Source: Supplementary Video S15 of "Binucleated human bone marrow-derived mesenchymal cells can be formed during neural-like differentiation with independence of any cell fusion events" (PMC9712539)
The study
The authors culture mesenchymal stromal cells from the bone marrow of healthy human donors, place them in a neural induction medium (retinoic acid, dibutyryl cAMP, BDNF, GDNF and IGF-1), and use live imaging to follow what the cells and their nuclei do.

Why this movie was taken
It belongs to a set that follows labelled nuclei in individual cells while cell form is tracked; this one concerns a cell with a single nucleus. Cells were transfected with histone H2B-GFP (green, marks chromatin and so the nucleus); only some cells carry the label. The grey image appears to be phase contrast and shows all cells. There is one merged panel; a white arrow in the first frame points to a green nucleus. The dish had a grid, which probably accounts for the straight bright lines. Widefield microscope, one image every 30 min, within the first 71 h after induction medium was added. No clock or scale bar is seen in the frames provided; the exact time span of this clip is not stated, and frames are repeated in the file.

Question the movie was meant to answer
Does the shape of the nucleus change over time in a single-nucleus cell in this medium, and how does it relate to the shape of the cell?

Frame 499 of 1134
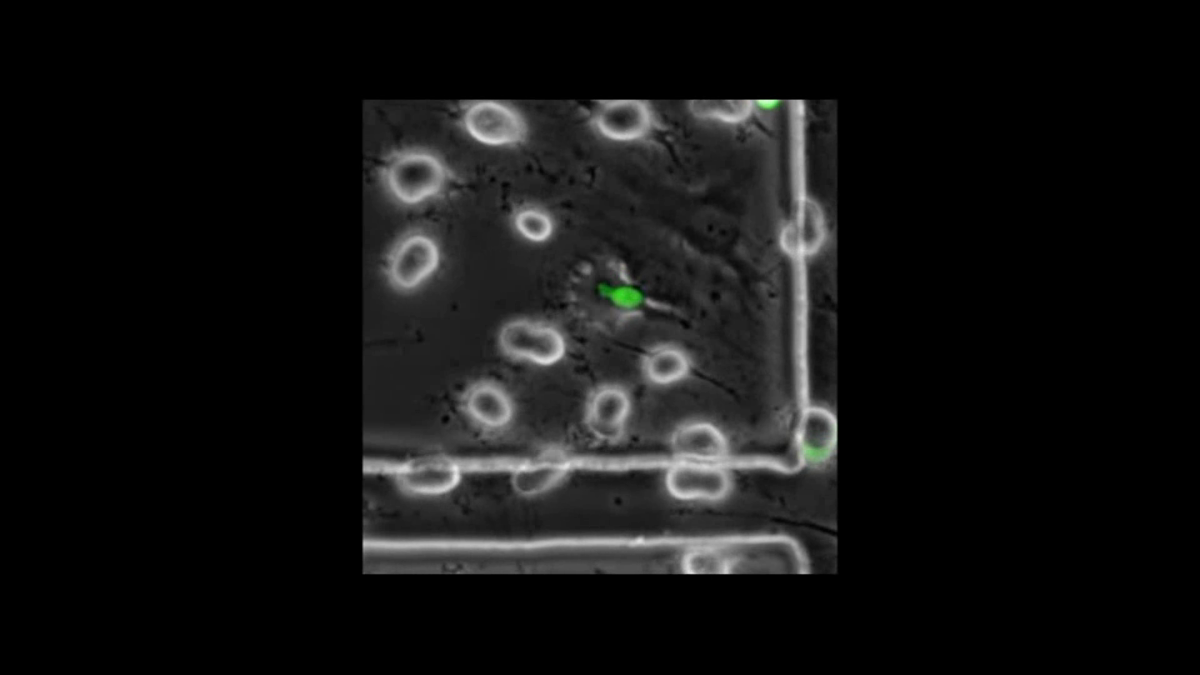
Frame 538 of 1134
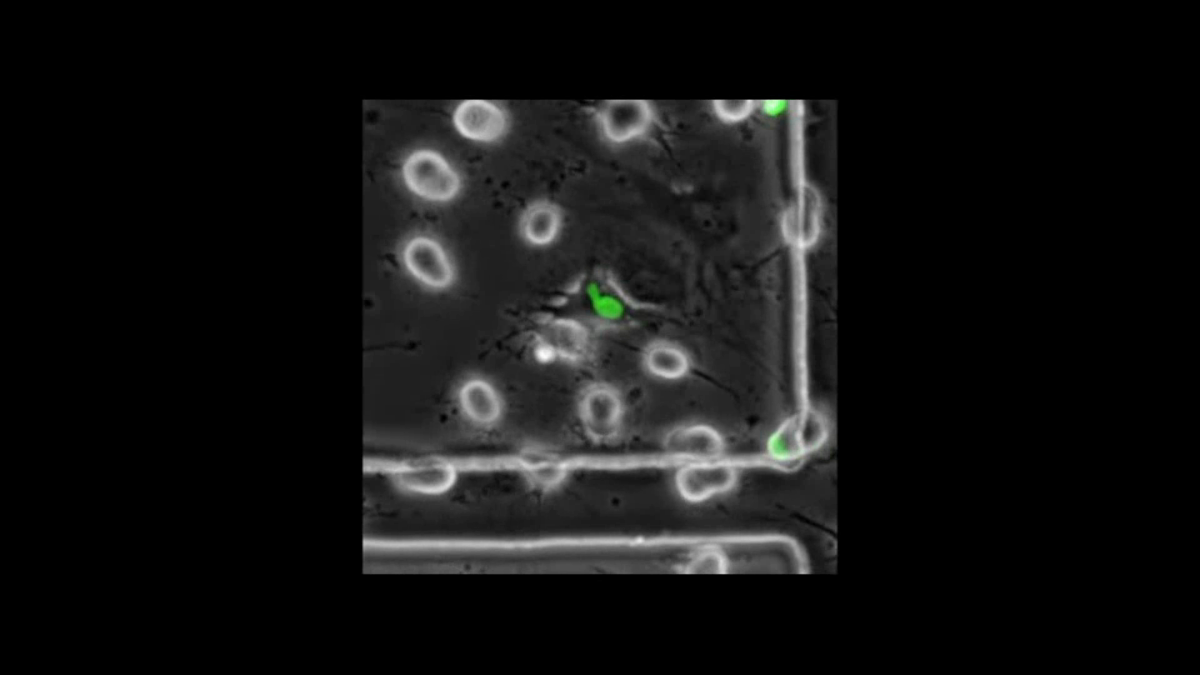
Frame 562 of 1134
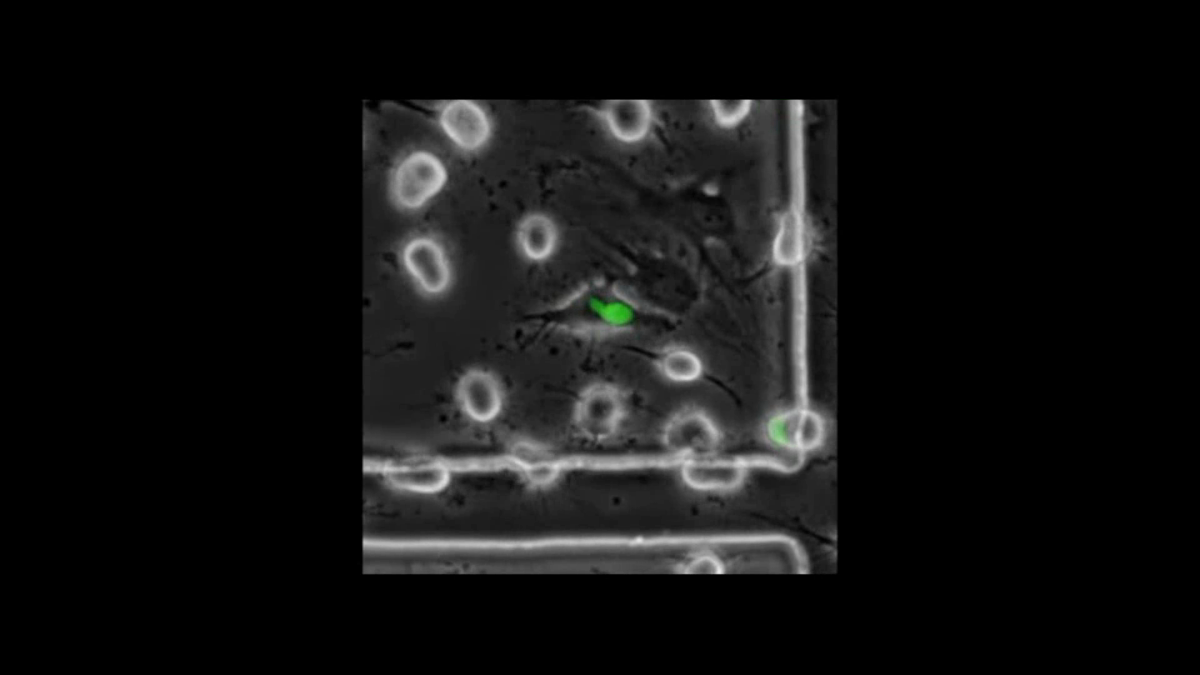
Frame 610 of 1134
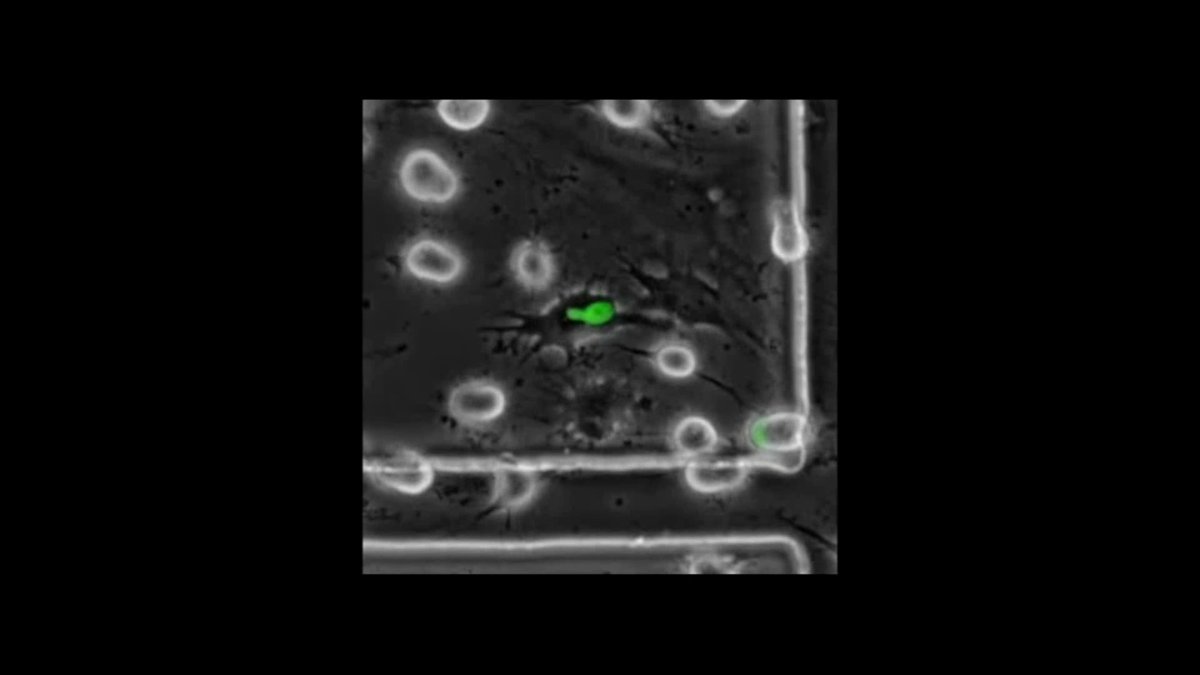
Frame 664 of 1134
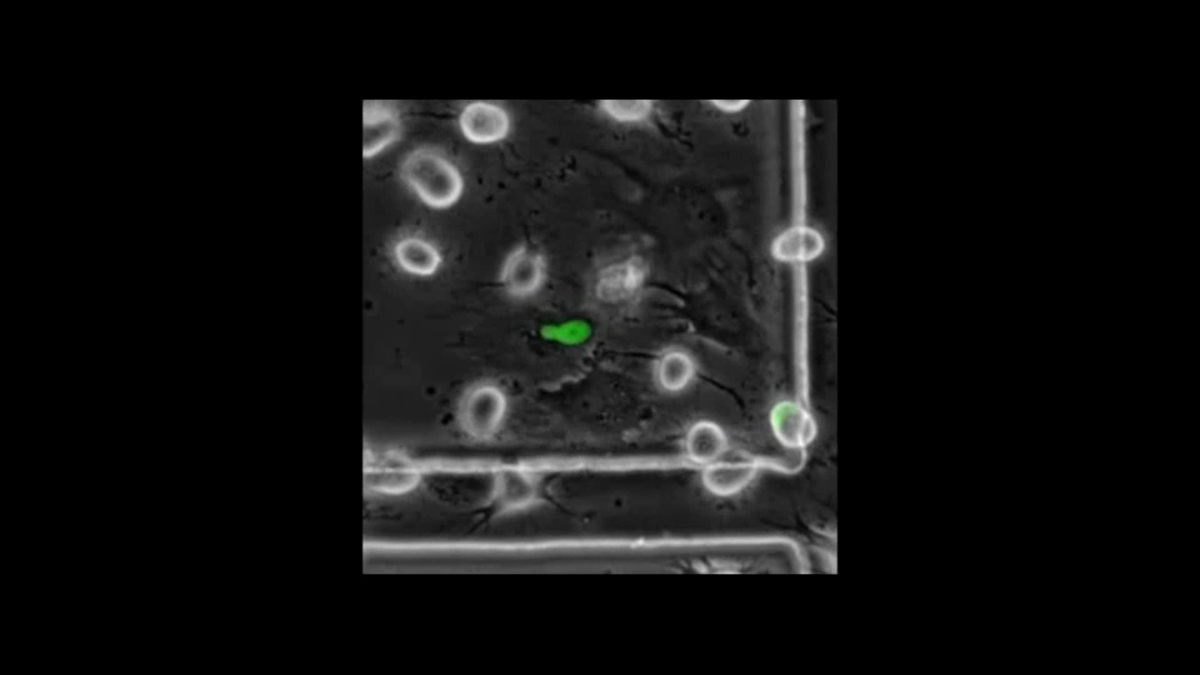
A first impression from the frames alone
The lobed nucleus outlasts rounding and relaxes over roughly a day in an already flat cell. Seen: the cell loses its halo and extends processes by about frames 484-562. The nucleus stays a sharp-necked club, and its tail fills in only slowly (narrow-to-broad width about 0.44 at 500-560, 0.56 at 664-688, 0.70 at 856-1000). Early rounding was different: the nucleus bent and lobed within hours. Known: lamins and chromatin resist deformation, and fibroblast nuclei can hold a shape after forces are removed. Inference: the nucleus shows hysteresis, deforming fast and recovering slowly. Its shape would then record past rather than present cell shape, so fixed-time nuclear morphology in this protocol could be misread as a differentiation state.

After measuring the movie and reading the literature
Club-shaped nucleus smooths slowly as cell respreads
In one rounded human marrow stromal cell that flattened out again, the club-shaped nucleus took roughly a day to become oval, but for much of that time the cell or nucleus was still flattening, and the authors had already reported the gradual return.

The tests that would settle the claim could not be run: cell spread area is unmeasurable in the crowded late field, there is no 3D or envelope data, and the one available substitute, shape against nuclear area after removing trends, was null (rho 0.05). What follows is one cell.

The arrowed cell rounds within hours of neural induction, stays round with a bending, mobile nucleus until about 28 h, then puts out processes and becomes flat. Each picture is held for eight frames, so a frame is 1/16 h.

The first reader's central observation is real. The nucleus enters spreading as a club with a narrow tail. Narrow-to-broad width is about 0.47 at 28-35 h, 0.59 at 41-43 h, 0.69 at 53-56 h and 0.76 at the end, against 0.77 in the starting ellipse; 10-90% takes about 22 h at any outline threshold. The signal is unsaturated by then and the club survives in-plane turning.

Two parts need trimming. First, the cell is not flat for most of the recovery. The halo is finally lost at about 37-41 h and the sharp neck goes with it: solidity reaches 0.95 by 41-43 h. A blunt taper then fades over another 10-15 h, while the nucleus keeps widening from 790 to 951 square pixels. I infer, without proof, a nucleus still being thinned in a settling cell; summed fluorescence varies by a quarter, so some volume gain is possible. Second, 'fast' deformation is poorly based: necking develops over 10 h or more, and the abrupt narrowing at 28 h follows end-on views.

Of four other movies opened, only S16 has usable respreading nuclei. Its two-lobed nucleus shows a cleft for about 15 h, shallower with time, in a cell that keeps some halo. Its neighbour nearly doubles in projected area within about an hour, then stops; it had no neck, so it shows that flattening can be quick, not that necks vanish quickly. Counting this movie, 2 of 3 respreading nuclei lose or keep a constriction slowly; only 1 of 1 is a tailed single nucleus. S6, S13 and S14 gave none.

The source paper states both facts: single nuclei 'gradually adopted their original ellipsoid shape', lobed ones 'preserved their shape for hours'. Its Fig. S7 could be read only as a legend. The idea that nuclear shape depends on history is in print, as are minutes-fast rounding and slow coupled spreading in mesenchymal cells.

Verdict: a sound, already reported observation; the numbers are new for one cell. Hysteresis beyond the cell's own slow spreading is possible, not demonstrated.

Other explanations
1. True nuclear hysteresis, set by lamina or chromatin with no further change in the cell. For: ratio climbs 0.59 to 0.76 from 41 to 70 h with little halo left, without detectable detrended link to area; left S16 nucleus keeps a visible cleft about 15 h. Against: this nucleus's area is still rising, deformation not clearly fast, left S16 cleft does become shallower while its cell is still changing. The right S16 nucleus is only a weak counterexample, since it had no neck to lose. Probability 0.25.
2. Neck held by microtubules, centrosome or vimentin and gradually released. No cytoskeletal label; untested. Probability 0.15.
3. Tilt, defocus, bleaching or threshold artefact. Against: neck persists through in-plane turns, three thresholds agree, no late saturation. Probability 0.05. Tilt does spoil the round-cell values.

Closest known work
Nearest: PMC9712539 (source, opened): same cell, same gradual return, and lobed nuclei kept for hours. Left as new: only the time course (about 22 h, n = 1) and its order relative to halo loss.
PMC8730821 (opened): nuclear shape is 'generated irreversibly by movements of the cell boundary' and 'the history of how the cell changes shape is important'; elongated fibroblast and abnormal cancer nuclei do not relax when the cell is removed. Covers the reader's idea in other cells; predicts change only when the cell changes.
PMC4177564 (opened): mouse mesenchymal cells; cell and nuclear areas coupled over spreading up to 24 h; nuclei round within minutes after trypsin. No tailed nuclei.
PMC10848534 (opened, same group 2024): tail-less, tailed and lobed nuclei with volumes (tailed about 307, flat cells about 419 cubic micrometres) and lamin A/C lining; no respreading kinetics in passages read. The volumes mean late area growth may partly be volume gain, against pure thinning.
PMC13761373 (abstract only): blebs as plastic deformations, some long-lived.
PMC5673577 (Tocco 2018): not available.

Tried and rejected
Splices or repeats (steady 8-frame step). Threshold dependence. Saturation after about 32 h. Tilt of the late club. Sigmoid fit to area failed, no plateau. Cell-area measurement abandoned. Area-shape correlation of 0.87 rejected as proof of coupling (0.05 detrended). First statement that the left S16 cleft persists about 17 h unchanged was narrowed after remeasurement: visible about 15 h, shallower with time, last frames blurred near the grid line.

